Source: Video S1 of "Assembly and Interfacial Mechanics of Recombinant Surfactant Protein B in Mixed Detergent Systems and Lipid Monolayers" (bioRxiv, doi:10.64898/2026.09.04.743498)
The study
The author makes a recombinant version of lung surfactant protein B (rSP-B, lacking the insertion sequence and Cys48) in E. coli, and examines how it behaves in mixed DPC/SDS detergent solutions and in DPPC/POPG lipid films.

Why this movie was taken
It is a representative raw recording from nanoparticle tracking analysis (NTA), used alongside dynamic light scattering to size particles in the sample. There are no cells. The sample is purified rSP-B in 0.2% (w/v) DPC/SDS (9:1), measured undiluted at 25 °C in a NanoSight NS500 with a 532 nm laser. No fluorescent label is mentioned; the greyscale image is laser light from the sample, and software follows individual particles from frame to frame to obtain diffusion coefficients and sizes. Particles below about 30 nm are outside the detection range. Single panel, no printed clock or scale bar. The methods state 90 s videos at 30 frames per second; whether this file covers the full recording at original speed is not stated.

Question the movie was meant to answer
Are particles large enough to be tracked present in this sample, and how do they move and differ from one another?

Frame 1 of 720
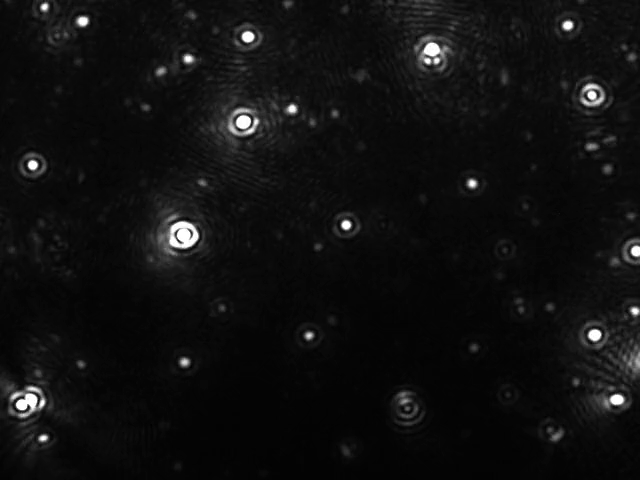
The sample is a protein-detergent solution in which rSP-B, a small, strongly hydrophobic saposin-family protein, is kept soluble by mixed DPC/SDS micelles. In the lung, SP-B binds anionic surfactant lipids and helps transfer lipid between membranes and the film at the air-water interface. Native SP-B forms dimers linked through Cys48; this version lacks that cysteine, so any larger assembly must be held together some other way, probably by hydrophobic and electrostatic contacts. Micelles of these detergents, and small rSP-B-micelle complexes, are typically only a few nanometres across, so they should fill the dark background unseen.

Particles large enough to track are already present: dozens of separate scatterers are suspended in the solution, from faint spots to a few saturated ones. Scattering rises very steeply with size, so this spread suggests a mixed population, although depth and illumination also alter brightness; the rings are diffraction, not shells. A few particles lie so close that their images overlap, which could mean contact or merely alignment in depth. Light alone cannot distinguish rSP-B assemblies from detergent-rich aggregates or contaminants. The coming frames test Brownian motion: smaller particles should wander farther between frames, giving their hydrodynamic size.

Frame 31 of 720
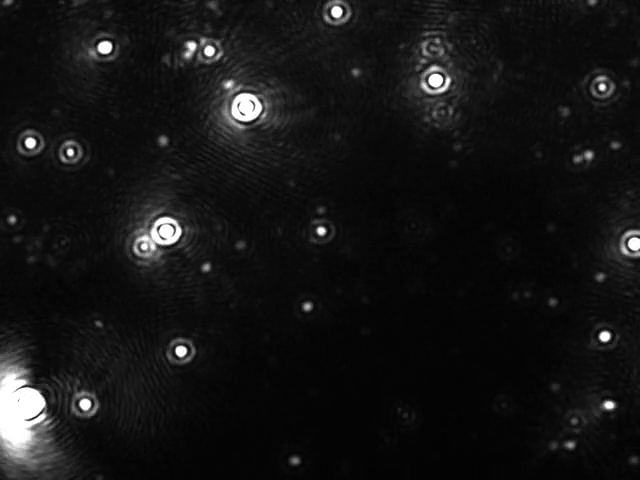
The suspended particles are diffusing individually, as Brownian motion predicts: over these 30 frames (about one second if playback is at the recorded rate), neighbours shift by different amounts in different directions, with no strong common flow. The brightest scatterers mostly make short excursions and stay traceable, while many faint ones cannot be followed across this interval. That fits smaller particles diffusing faster, although faint ones also drop below detection more easily. A ringed, out-of-focus particle low in the field flickers several-fold within two frames, sometimes as a two-lobed image, before fading almost completely. Rotation of an irregular particle, or interference within a close pair, explains such abrupt changes better than diffusion in depth, and its loss need not mean disassembly.

Close encounters look mostly transient. The cluster near the top separates, and a dimmer particle beside one bright scatterer overlaps it, then appears distinct, so alignment or loose proximity is likelier than stable binding. The lower-left pair merges into one elongated image, which then brightens in place into strong glare; this is a resident scattering far more light, so neither fusion nor growth can be inferred.

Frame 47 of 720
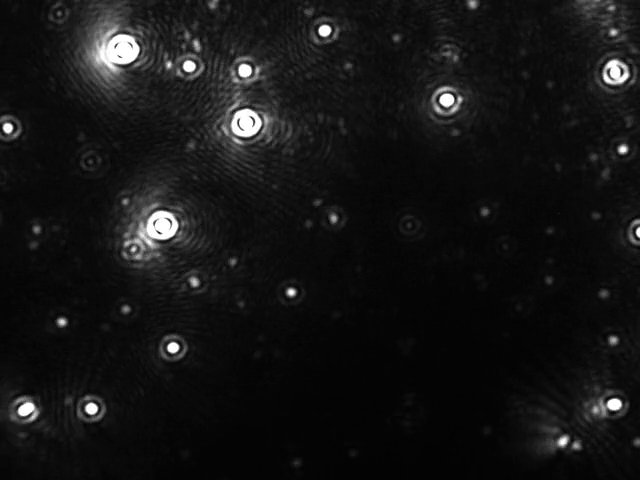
The suspended particles keep diffusing independently, and several change their scattering strongly while barely moving. At the lower-left edge the glare collapses, returns and collapses again within 16 frames, leaving a compact, slightly elongated image in nearly the same place. The upper-left particle and one near the upper-right edge meanwhile become much brighter. Tumbling of irregular assemblies could do this, as could diffusion in depth through the laser sheet; growth or breakup need not be involved. Brightness is therefore a poor measure of size here, and displacement the safer one.

Two close encounters also argue against firm binding. A faint particle beside the upper-central bright scatterer moves clear of it and brightens, while the companion of the left-central scatterer overlaps it, then reappears farther away. Whether these particles contain rSP-B remains unresolved.

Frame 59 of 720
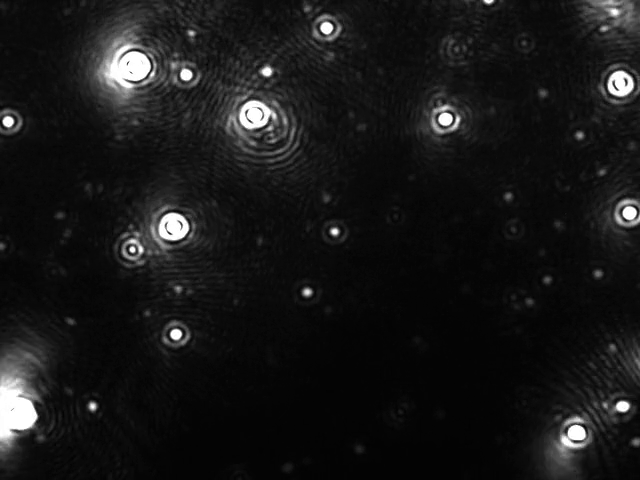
The large scatterer at the lower-left edge is probably tumbling, and it now looks composite. Its compact image changes from elongated to two touching lobes, then to a striped form, and swings twice into saturation within 12 frames while staying almost in place. A large particle should drift in and out of the light sheet more gradually than that, so rotation of an irregular assembly fits better than depth alone. Two close particles whose scattered light interferes would look similar. The lower-right scatterer also alternates between double and single images before brightening. Growth is not shown in either case.

The small particle near it, by contrast, dims and loses its rings while barely moving, as diffusion out of the best-lit or focal depth would predict. Other particles still scatter up and down independently, but many lean the same way sideways, so slight drift may be added to Brownian motion and would need subtracting before sizing. The left-central scatterer edges away from its flickering companion, again arguing against firm binding.

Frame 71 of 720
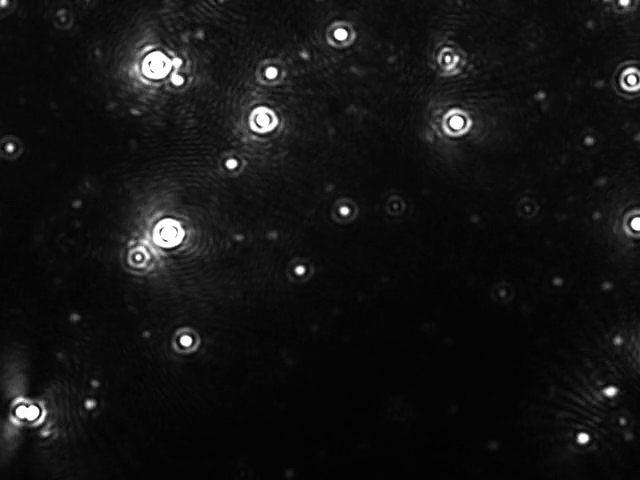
The composite scatterer at the lower-left edge is probably one irregular assembly still tumbling. Its glare collapses within two frames, and two lobes then stay together, merging into one elongated image and separating again while their alignment shifts. Two unattached particles would usually have drifted apart by now, although a chance pair remains possible. The lower-right scatterer flashes bright and dims again within a few frames in nearly the same place, also as rotation would predict.

Depth diffusion better explains slower changes. A particle beside the upper-central scatterer brightens gradually while moving away. It coexists with the fading ring pattern there, so it need not be a shed fragment.

The left-central companion nearly vanishes, then returns closer to its neighbour. Its earlier retreat therefore argued only against rigid attachment, not against weak association. Only a modest majority of traceable particles end displaced the same way sideways, and their average shift is a small fraction of the typical individual excursion, so Brownian motion dominates any drift.

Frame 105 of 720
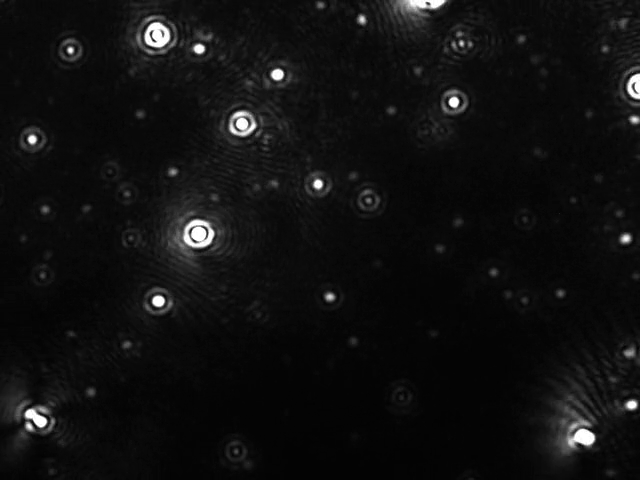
The particles are still moving by independent Brownian motion, with at most a slight shared drift. The left-central scatterer and a fainter particle in the middle of the field move one way sideways, while the upper-central scatterer and a small ringed particle below the left-central one move the other way. Averaged over the tracked particles a small common shift remains, about a third of the typical individual excursion, so any flow is weak beside diffusion.

The left-central companion flickers but ends clearly farther from its neighbour, and the small particles beside the upper-left scatterer also separate from it, so lasting attachment looks unlikely for both. That scatterer dims over several frames, then recovers, so it has not broken up; depth diffusion or rotation could explain this.

The two lower-left lobes, however, stay together while their axis turns from level to oblique, and together they wander at less than a fifth of the typical mean-square rate. Small unattached particles would have separated, so a large, slow, tumbling assembly is now the better reading. The lower-right scatterer flashes twice in place, as rotation would predict. A very strong scatterer now appears at the top edge, probably diffusing into view; assembly of new particles need not be invoked.

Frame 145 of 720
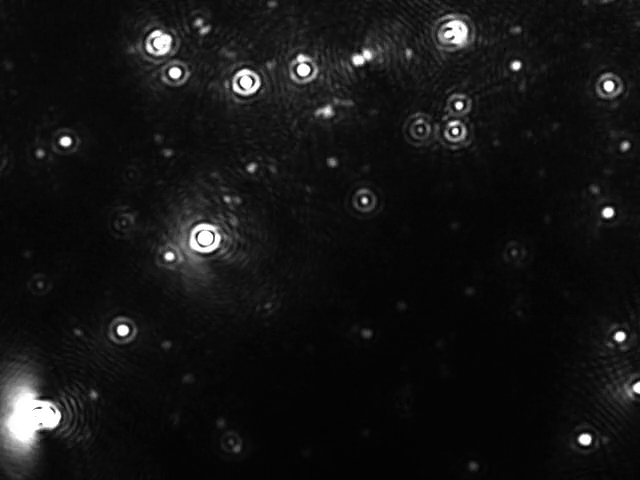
The particles are still diffusing independently: one rises toward the upper-left group, the scatterer below the left-central one travels down and sideways, and a strong particle moves inward from the right edge. The mover below keeps nearly constant brightness and ends several times farther away than its left-central neighbour. Its mean-square steps are roughly two to four times larger, as expected if it is smaller, so part of the net difference is chance.

Tumbling irregular assemblies remain the best reading for a few composite scatterers that hardly travel. The lower-left scatterer shows two lobes, then one round image, then saturates in place, as an elongated assembly turning through end-on would. The lower-right one dims abruptly to a double image, then looks single, and a dim, speckled particle near the top right flares, fades and flares again almost without moving. The upper-central scatterer nearly vanishes and recovers within about 13 frames, but it wanders at an ordinary rate; a particle that mobile is probably small enough to turn within a frame, so depth or interference with a neighbour may explain this better.

The particle emerging beside the left-central scatterer swings around it as it brightens, so it is probably a passer-by, not a shed fragment.

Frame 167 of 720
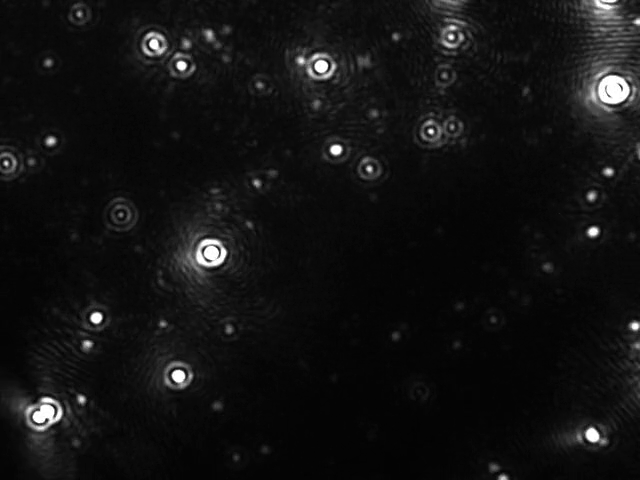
The particles are still diffusing separately, and much of their blinking looks like rotation rather than assembly or breakup. The upper-left scatterer almost vanishes twice within 22 frames yet recovers in nearly the same place, and the lower-left one passes from glare through a single round image to stripes, glare and two oblique lobes. Rotation slows with the cube of size and translation only in proportion, so a particle a few hundred nanometres across should turn within tens of milliseconds, changing its scattering before it travels far. Interference within unresolved pairs remains possible.

The left-central companion recedes and fades from view, supporting a passer-by. Above the lower-left scatterer, a faint particle brightens, approaches its neighbour and swings below it, then dims; the two stay resolved, so this is an encounter without visible fusion. Between these groups, a faint resident particle flares, dims and flares again, so it need not be newly assembled. Such dropouts could shorten tracks used for sizing.

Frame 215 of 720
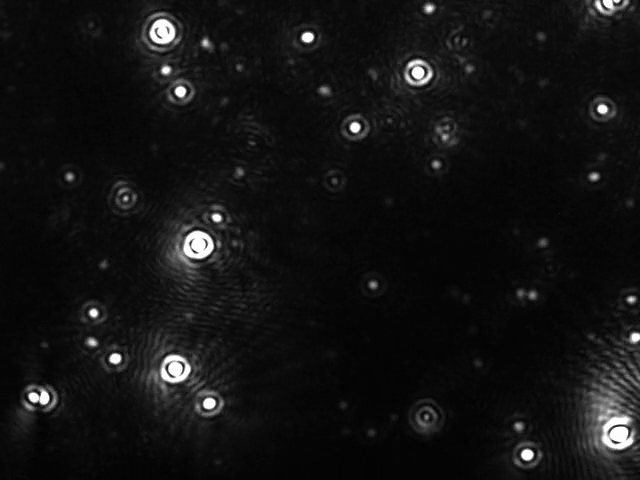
The particles still diffuse singly, and this interval gives the clearest evidence that touching images need not mean binding. Above the lower-left scatterer, two particles approach until their images touch, then lie clearly apart eight frames later; charge on SDS-containing particles might oppose sticking, but they may simply have passed at different depths.

The lower-left scatterer's lobes remain paired through another cycle of round, striped and two-lobed images, so persistent association is likelier than a chance overlap. The lower-right scatterer, however, shows two spots that nearly separate before one round, saturated image returns, so an interfering or loosely associated pair remains as plausible there as a tumbling assembly.

The strong scatterer near the right edge flares at about frame 179, falls to a small fraction of that within 8 frames, flares again near 203 and ends weak. These repeated reversals fit changing orientation or interference, perhaps on top of movement in depth, rather than one gradual departure. A faint particle beside the lower-central scatterer brightens late, as entry into better-lit depth could produce. The brightest scatterers shift in unequal directions, so Brownian motion still dominates any weak flow.

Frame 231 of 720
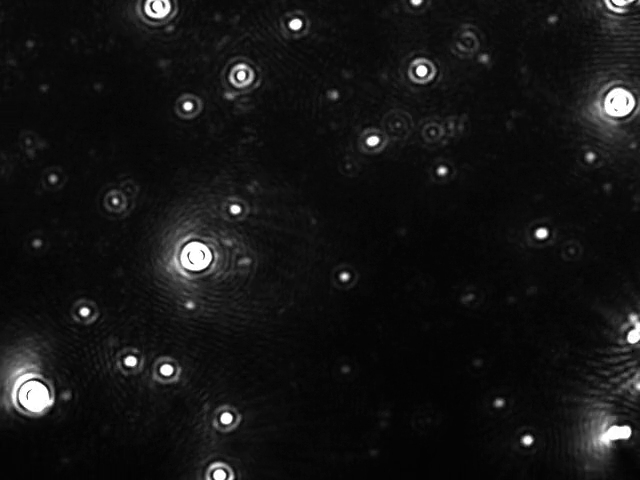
The particles continue to diffuse separately, and both fast and slow changes in scattering are now visible together. The lower-central scatterer falls from saturation to a dim spot within about eight frames, then partly recovers in the same place. Its faint neighbour fades and returns too but stays resolved, so neither merged with the other nor broke up. The upper-central scatterer likewise nearly vanishes and recovers, as rotation or interference would predict.

The particle near the right edge brightens into saturation while moving little, but unevenly, with a dropout at about frame 223. Its earlier dimming was therefore temporary; movement toward better-lit depth may set the overall rise, while the dropouts need something faster, such as changing orientation.

Two particles, one beside the upper-left scatterer and one at the bottom edge, become prominent within a few frames and persist. The bottom one was already faintly visible, so new assembly is not implied.

The lower-left lobes rotate, become striped, pair again and flare, consistent with one tumbling assembly. The lower-right scatterer ends elongated, leaving its assembly-or-pair question open.

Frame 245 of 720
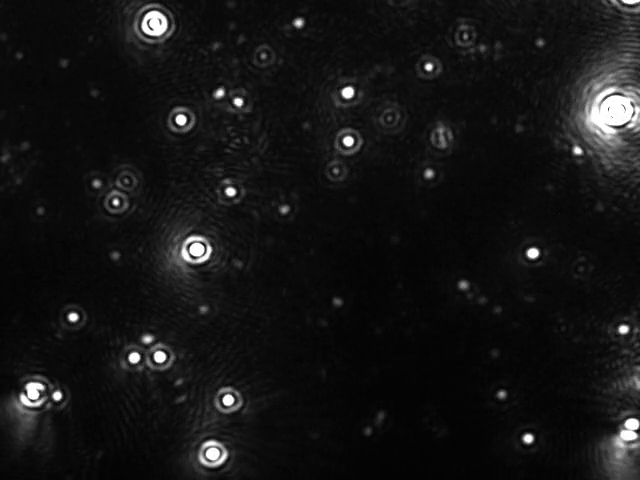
The particles remain separate even when crowded, and neighbours scatter independently. In the pair above the lower-left scatterer, the left member fades and recovers, then the right one does, while a third brightens just above them. All three stay resolved, so this is crowding without visible fusion. Beside the lower-left scatterer, a faint resident brightens within five frames and keeps its brightness as its neighbour cycles from glare to two lobes, glare, dim stripes and a bright ringed image. They therefore probably vary independently, though weak association cannot be excluded.

The lower-right scatterer alternates between elongated and two-spot images, its axis ending near vertical after starting level. That favours one assembly or a lasting pair turning over, but two loosely associated particles remain possible.

The bottom particle and its lower-central neighbour move up while the top-left ones move down, so shared flow stays weak. One upper-left particle fades to faint rings within three frames after brightening, probably through rotation or depth.

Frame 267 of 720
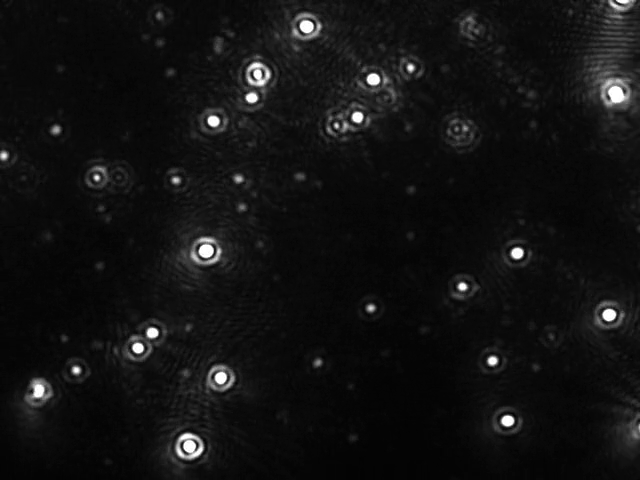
The particles keep diffusing, and one speckled scatterer near the upper right now proves to be at least two out-of-focus particles. Two ring patterns separate, one above the other, turn more nearly side by side, then overlap into speckle again. Interference within a close pair therefore explains some complex images that I was inclined to assign to single tumbling assemblies; whether this pair is bound is unknown.

The pair above the lower-left scatterer also stays close, turning from level to oblique. Its members now flare and dim together, unlike earlier, so loose association is possible, though overlapping light could couple them.

The bright upper-left scatterer falls to a dim spot within about four frames and stays weak, probably after rotation or movement in depth. The small neighbour of the lower-left scatterer is no longer distinguishable, without evidence of fusion. The lower-right scatterer largely leaves at the edge, so its assembly-or-pair question stays open.

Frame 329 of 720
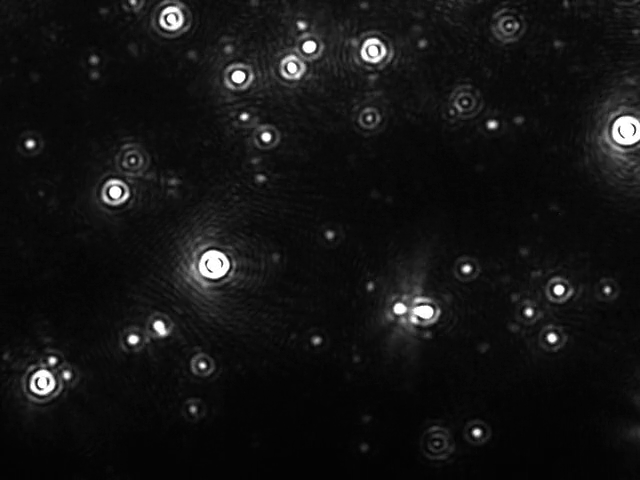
Most particles keep diffusing singly, but one large composite scatterer is being driven across the right half of the field. It enters at the lower-right edge at about frame 313, is a row of bright spots by 319, and is traceable without a break as it travels inward and upward to frame 329. Its steps are three to five times the typical Brownian step and nearly all point the same way, slowing as it goes; at the instrument's usual scale of about 0.17 µm per pixel (PMC5543194) and 30 frames per second, it covers roughly 20 µm in a third of a second. Diffusion cannot explain such a straight, fast run, especially for a large object. Particles close to its path do not join it, so flow confined to another depth, or a force acting on the assembly itself, is likelier. Its spots stay together throughout, so it behaves as one assembly; its sudden appearance is not evidence of assembly.

The lower-left scatterer breaks into three or more spots, flares, spreads into more widely spaced spots, then ends as a bright ringed particle with two small neighbours. My reading of one tumbling assembly now looks too simple: a loose or changing group fits better, although particles may have been exchanged.

The left-central scatterer dims, then brightens to saturation over about 30 frames with little net movement, probably through depth or orientation rather than growth.

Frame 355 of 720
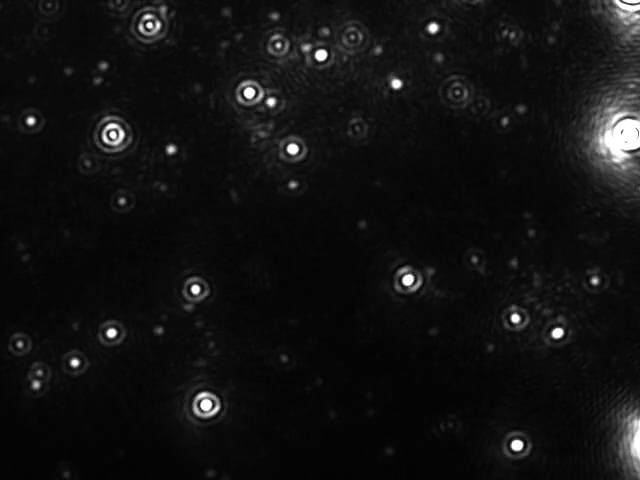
The composite scatterer right of centre finishes its directed run and then reverses. It continues inward until about frame 335, slowing, then drifts back more slowly the other way for the next 20 frames. It is therefore the same object that crossed from the lower-right edge, and whatever drove it has weakened or turned. Its image passes from two lobes to a row of three spots, tilts the opposite way, becomes a row again, then ends as one round ringed image, as an elongated assembly turning end-on might look. Interference within a loose group remains possible.

Between frames 342 and 346 the left-central scatterer drops from saturation to an ordinary ringed spot, while a dim resident far below it becomes bright; both changes last. On the upper left, one particle dims as its ringed neighbour brightens. These opposite changes argue against uniform laser dimming, and rotation or depth fits without growth. The lower-left group's glare collapses to two weak spots by frame 351, so whether its large member turned, left the lit depth or separated is unclear.

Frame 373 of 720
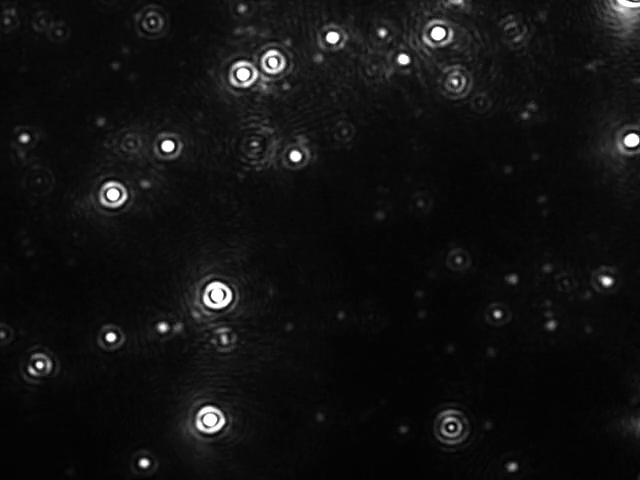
The particles are redistributing in depth while still flickering quickly. At upper left, one ringed particle fades over about 10 frames as the particle below it brightens to saturation, which fits diffusion out of and into the well-lit depth. Near lower right, by contrast, a ringed particle switches between strong and almost invisible within two to four frames in one place, ending strong. Its ring spacing does not change, so it has stayed at about the same depth, and changing orientation or internal interference is likelier. The lower-central scatterer drops sharply, nearly vanishes and returns to saturation close to its starting place, so it has not disassembled.

The composite scatterer right of centre loses its glare within three frames, leaving only faint spots and rings, and does not recover. Tumbling alone, as I suggested earlier, explains that lasting loss poorly; departure in depth or separation of a loose group remains possible.

At far left, where the lower-left group lost its glare, two weak spots move together, overlap as a double, striped image and end as one ringed image in nearly the same place. The group has therefore probably stayed there, drawn together or turned, although chance alignment is not excluded. The upper-central pair stays resolved despite its closeness.

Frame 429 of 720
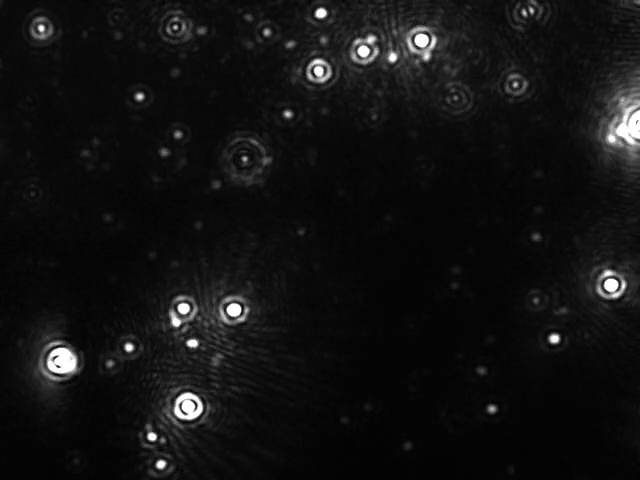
The particles still meet and part without visible fusion, even where they crowd. Two small particles approach the strong scatterer above the lower-central one, and by frame 392 only one is distinct, almost touching it. Two lie beside it again by frame 401, and its upper neighbour ends farther away. Weak attraction could prolong such a visit, but the separation argues against firm sticking; fringes from overlapping scattered light make brightness here unreliable.

The far-left particle regains strong glare by frame 389, then passes through two stripes, an off-centre spot, a round ring and saturation in nearly one place, wandering at about a quarter of the typical mean-square rate. That favours a large irregular assembly or lasting pair over the chance alignment I left open, without showing what binds it.

A two-lobed scatterer flares briefly right of centre: faintly ringed at frame 413, saturated at 417 and gone by 423, as a large particle crossing or tumbling through the lit depth would look. The ring pattern near lower right flickers and then fades by frame 392. An upper-left scatterer drops sharply after frame 401 and, apart from a probable dim, ringed return, is lost; rotation or depth remains likelier than disassembly.

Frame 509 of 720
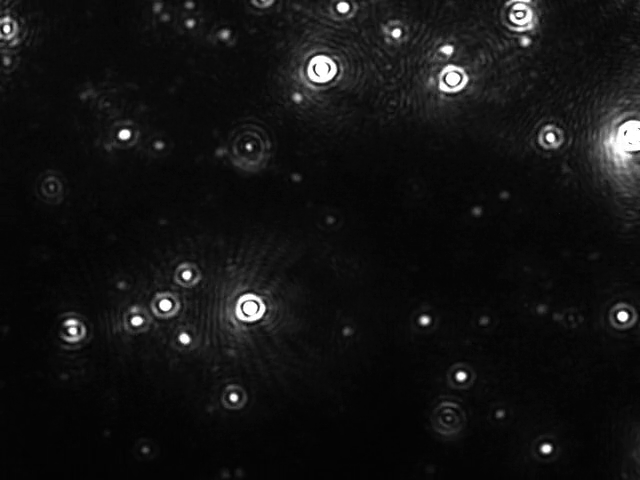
The particles in the lower-left crowd still approach and separate without visible fusion. Two have touching images at frame 442 but lie apart by 456; later one nearly fades and returns, and four resolved neighbours remain at the end. Any attraction among them is probably too weak or brief to hold them together.

The far-left particle flares and shows two lobes again before it loses its complex image, fades almost away by frame 482, then brightens and looks striped again by 509. Slow passage through depth, with rotation or interference layered on top, probably explains this better than breakup, and supports a lasting pair or irregular assembly. The broad ring pattern left of centre also nearly disappears and returns close by, sometimes within two frames and with similarly broad rings, so it probably stays far out of focus while its scattering changes with orientation.

Several strong scatterers end displaced the same way sideways, but the far-left one rises while two at upper right descend, so slight drift may accompany Brownian motion. The lower-central scatterer drops from saturation late, with no visible fragments. At the right edge, a large scatterer's glare collapses and returns, as tumbling could produce.

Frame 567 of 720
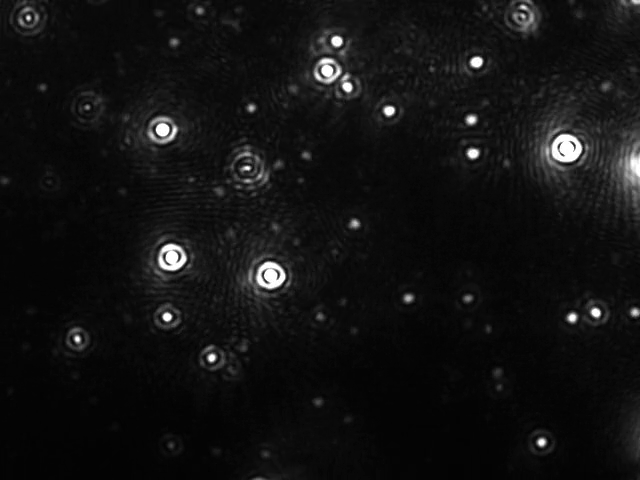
The particles are still meeting and parting without visible fusion, while their scattering changes both slowly and abruptly. In the lower-left crowd, two neighbours lie close at frame 538 and then separate steadily as the upper one brightens to saturation, a gradual rise that fits entry into better-lit depth rather than growth. Near the right edge, a resident flickers instead: it nearly vanishes around frames 543-547, returns, and only saturates at 567 while moving little, so changing orientation or interference is likelier there. At the bottom edge a very strong scatterer flares to full glare at 563-565 and is almost gone two frames later.

The particle below the crowd flares by frame 519, drops to a dim ringed image by 548, flares again and ends weak. A partner's image touches or overlaps it on different sides, so an interfering pair, perhaps loosely associated, is as plausible as one tumbling assembly. The far-left particle passes from a striped, hooked or elongated image through near-disappearance to a round, ringed spot, consistent with rotation plus depth changes.

Two small particles now flank the upper-central scatterer but remain resolved, so binding is not shown.

